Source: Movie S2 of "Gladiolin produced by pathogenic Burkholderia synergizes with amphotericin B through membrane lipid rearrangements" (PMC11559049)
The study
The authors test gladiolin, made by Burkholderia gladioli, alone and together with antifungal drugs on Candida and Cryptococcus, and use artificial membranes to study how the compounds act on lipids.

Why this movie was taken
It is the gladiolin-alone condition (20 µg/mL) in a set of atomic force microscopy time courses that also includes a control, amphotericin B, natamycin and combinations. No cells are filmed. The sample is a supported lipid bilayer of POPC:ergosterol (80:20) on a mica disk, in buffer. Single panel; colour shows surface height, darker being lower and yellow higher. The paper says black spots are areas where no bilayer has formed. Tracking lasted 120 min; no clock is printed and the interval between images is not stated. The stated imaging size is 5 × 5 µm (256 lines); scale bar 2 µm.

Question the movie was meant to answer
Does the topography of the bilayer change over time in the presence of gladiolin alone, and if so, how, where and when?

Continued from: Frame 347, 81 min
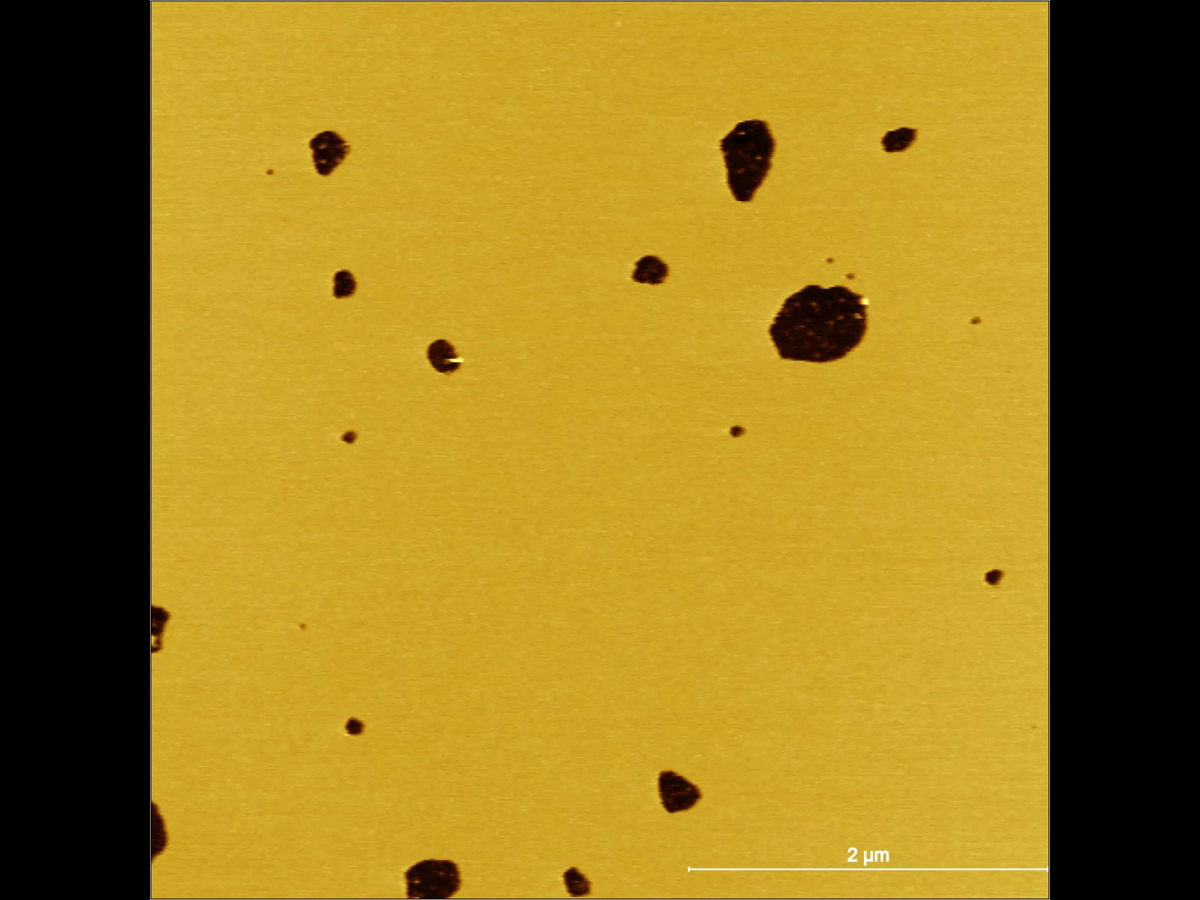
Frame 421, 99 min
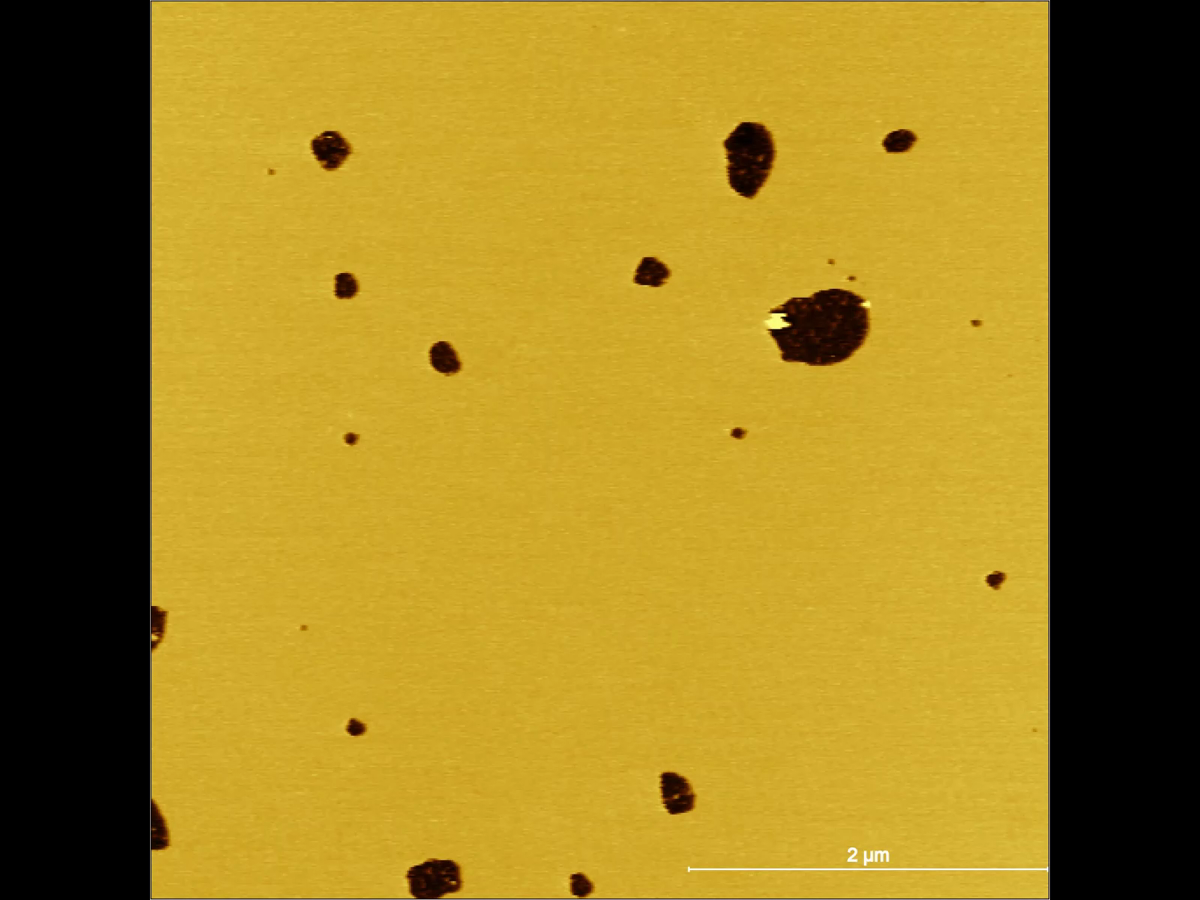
The membrane is still advancing over bare mica, slowly, taking about 6% of the total gap area, and some rims that had been holding now let go. The pear-shaped gap's long-held tapered tip retreats first, by roughly 25 nm, mostly in one step early in the interval, leaving a blunt oval still about 1.6 times as long as wide. The wedge-shaped gap low in the field then loses its side corner, by roughly 40 nm over a few scans around the middle of the interval, and the waisted gap smooths into an oval. These releases show that pinned edges can still give way, so the slowing need not mean that the supply of lipid area has run out. Line tension probably pulls in corners once they come free; whether gladiolin is still adding area cannot be seen.

The largest gap changes mainly along its upper left rim, which moves inward. A tall deposit builds up beside that stretch late on, while the oval gap's deposit disappears. Transfer by the tip or separate loss and capture are both possible, and neither deposit can be identified as lipid or gladiolin.

Fine dark specks pepper the sheet in one scan but are gone in the next, so they are probably tip noise rather than lasting pores. The sheet otherwise stays level, and pinholes persist.

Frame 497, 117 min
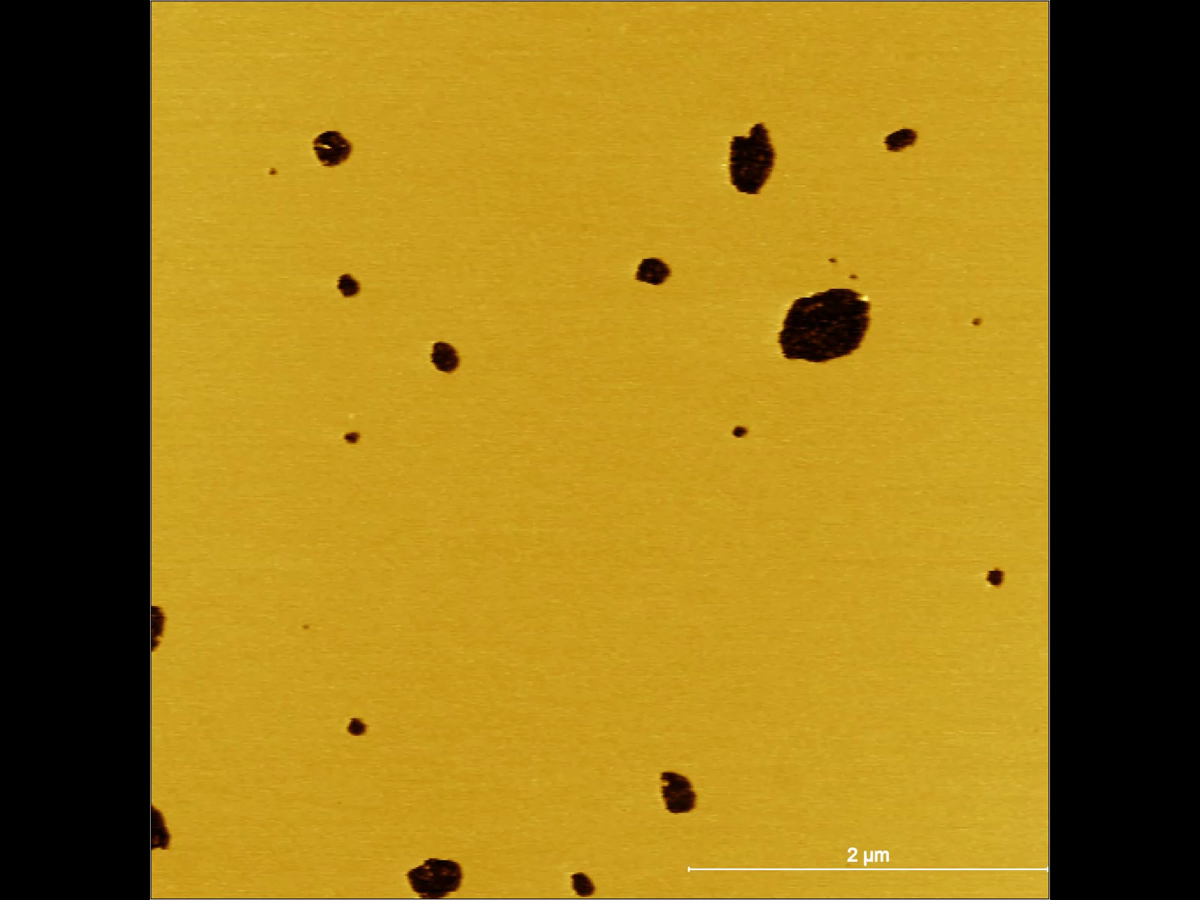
The membrane is still advancing, with no plateau as tracking nears its end, and the largest gap now loses its left end. There the tall deposit shrinks and smears out; just as it does, the adjoining upper left rim steps inward, and the corner fills soon after the deposit vanishes. The gap ends as a tilted oval, about 50–60 nm shorter and roughly an eighth smaller. The deposit may have been lipid that fused into the sheet, or an obstacle whose removal freed the rim; the tip could also have swept it away.

The second-largest gap shrinks only slightly until the last scan, when membrane suddenly covers its upper left shoulder, leaving a narrow notch at the top. This is another abrupt slip of a pinned edge. Several small gaps round slightly, as line tension would favour.

The sheet stays level, no lasting new hole opens, and even the faintest pinholes remain detectable. No shallow, recessed domains appear like those that spread in the study's amphotericin B movie, where that drug is known from other work to extract ergosterol from POPC bilayers (PMC7762259). Overall, the bilayer gained covered area rather than losing it. The solvent-only control, a different patch, lost far less gap area over a similar number of scans, about 14% against 53% here, so gladiolin may promote spreading, by insertion or otherwise, though one patch of each cannot prove it.

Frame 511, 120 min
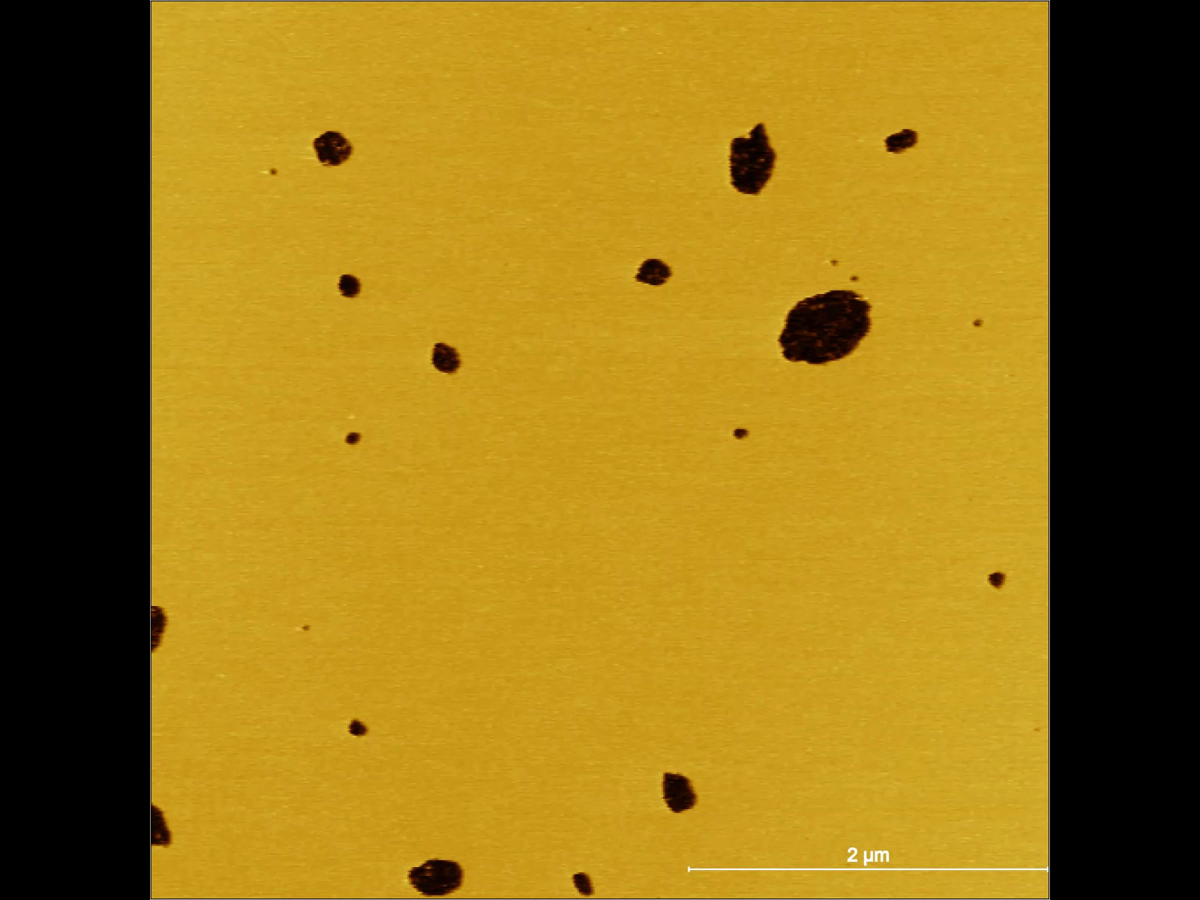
The membrane changes little in these last minutes, with total gap area constant to within 1%, but it keeps the ground it had just gained. The upper left shoulder of the second-largest gap stays covered, so that sudden advance was a real rim slip and not a one-scan glitch. The notch it left has narrowed from a blunt finger to a point, probably because lipid is filling in from its sides while the tip stays pinned. Other gaps, including the largest, closely match the previous scan, too little change to tell a pause from continued slow creep.

The bright speck at the largest gap's right shoulder has almost gone. It had sat there since the first scans, before gladiolin was added, so it was a long-lived deposit already in the preparation and not a product of the compound. The streak across the upper left gap is also gone and was transient. A very faint dark dot near the right edge lies where weak dips had already shown in several earlier scans, so it is at most a tiny old defect and not a new pore.

The sheet ends level, with pinholes open: gradual spreading, possibly promoted by gladiolin, without visible thinned domains or lipid loss.

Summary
The system is a fungal-like bilayer of fluid POPC ordered by ergosterol, resting on mica and interrupted by gaps with free edges. Lipid area can be gained or lost at these edges. The sheet was stable from 0 to 8 min. A caption at 11 min very probably marks gladiolin addition, and the bilayer at 14 min was unchanged.

From shortly after 20 min the edges began advancing over bare mica. Total gap area fell by about 21% between 14 and 28 min, then more slowly and unevenly, reaching a loss of about 53% by 120 min. Some rims crept while others held and then slipped by tens of nanometres, which suggests local pinning on the mica, with line tension drawing in freed corners. By 120 min the largest gap had lost just over 40% of its area, the pear-shaped gap over 60%, and the rounded gap low in the field roughly 70%. The sheet stayed level, and all the pinholes remained, though smaller.

The bilayer therefore covered more mica. Gladiolin inserting among the lipids is one possible cause, but the movie shows area and height, not gladiolin itself, and spreading also occurs without it.

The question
Yes, the topography changes, but only at the bilayer's edges. Existing gaps shrink from between 14 and 28 min onward, while the intact sheet shows no thinned or raised domains and no lasting new holes. The amphotericin B movie of the same series does show shallow recessed domains, so domains of that kind would have been recognisable here. An even thickness change across the whole sheet is harder to exclude.

The movie answers how, where and when, but not cause. In the solvent-only control, a different patch, gaps also change: some nearly close, the largest grows, and total gap area falls by about 14% after solvent addition, mostly early, having already fallen about 6% before it. Here every measured gap away from the field edges shrinks, and the loss continues to about 117 min, so the effect is larger than in the control. With one patch of each, different starting gaps and no stated scan interval, this supports a gladiolin effect without proving it. Finer sampling came in during the onset, though the retreat had begun one scan earlier.

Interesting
1. Pinholes survive while larger rims advance by about 50–100 nm; their own rims move in by only about 10 nm, and they keep their spacing. They are probably anchored to mica defects or adsorbed material, since line tension alone should close the smallest holes first. Confidence is moderate, because tip shape limits depth readings. Test: image with sharper tips, then strip the bilayer and rescan the same mica.

2. Spreading starts after a delay and proceeds partly by abrupt slips, one of them about 80 nm between consecutive scans. Slow uptake could build lateral pressure until pinned edges release. I am confident of the uneven motion, but not of the pressure explanation. Test: vary gladiolin dose, omit ergosterol, repeat the solvent control on patches with similar gaps, and compare continuously scanned with rarely scanned areas.

3. A tall deposit at the largest gap's left rim, present at 99 min, shrinks and disappears by 117 min as that end fills. It could be a lipid reservoir fusing with the sheet, or an obstacle cleared by the tip. Confidence is low, from one event. Test: combine AFM with fluorescent lipid and vary the tip force.

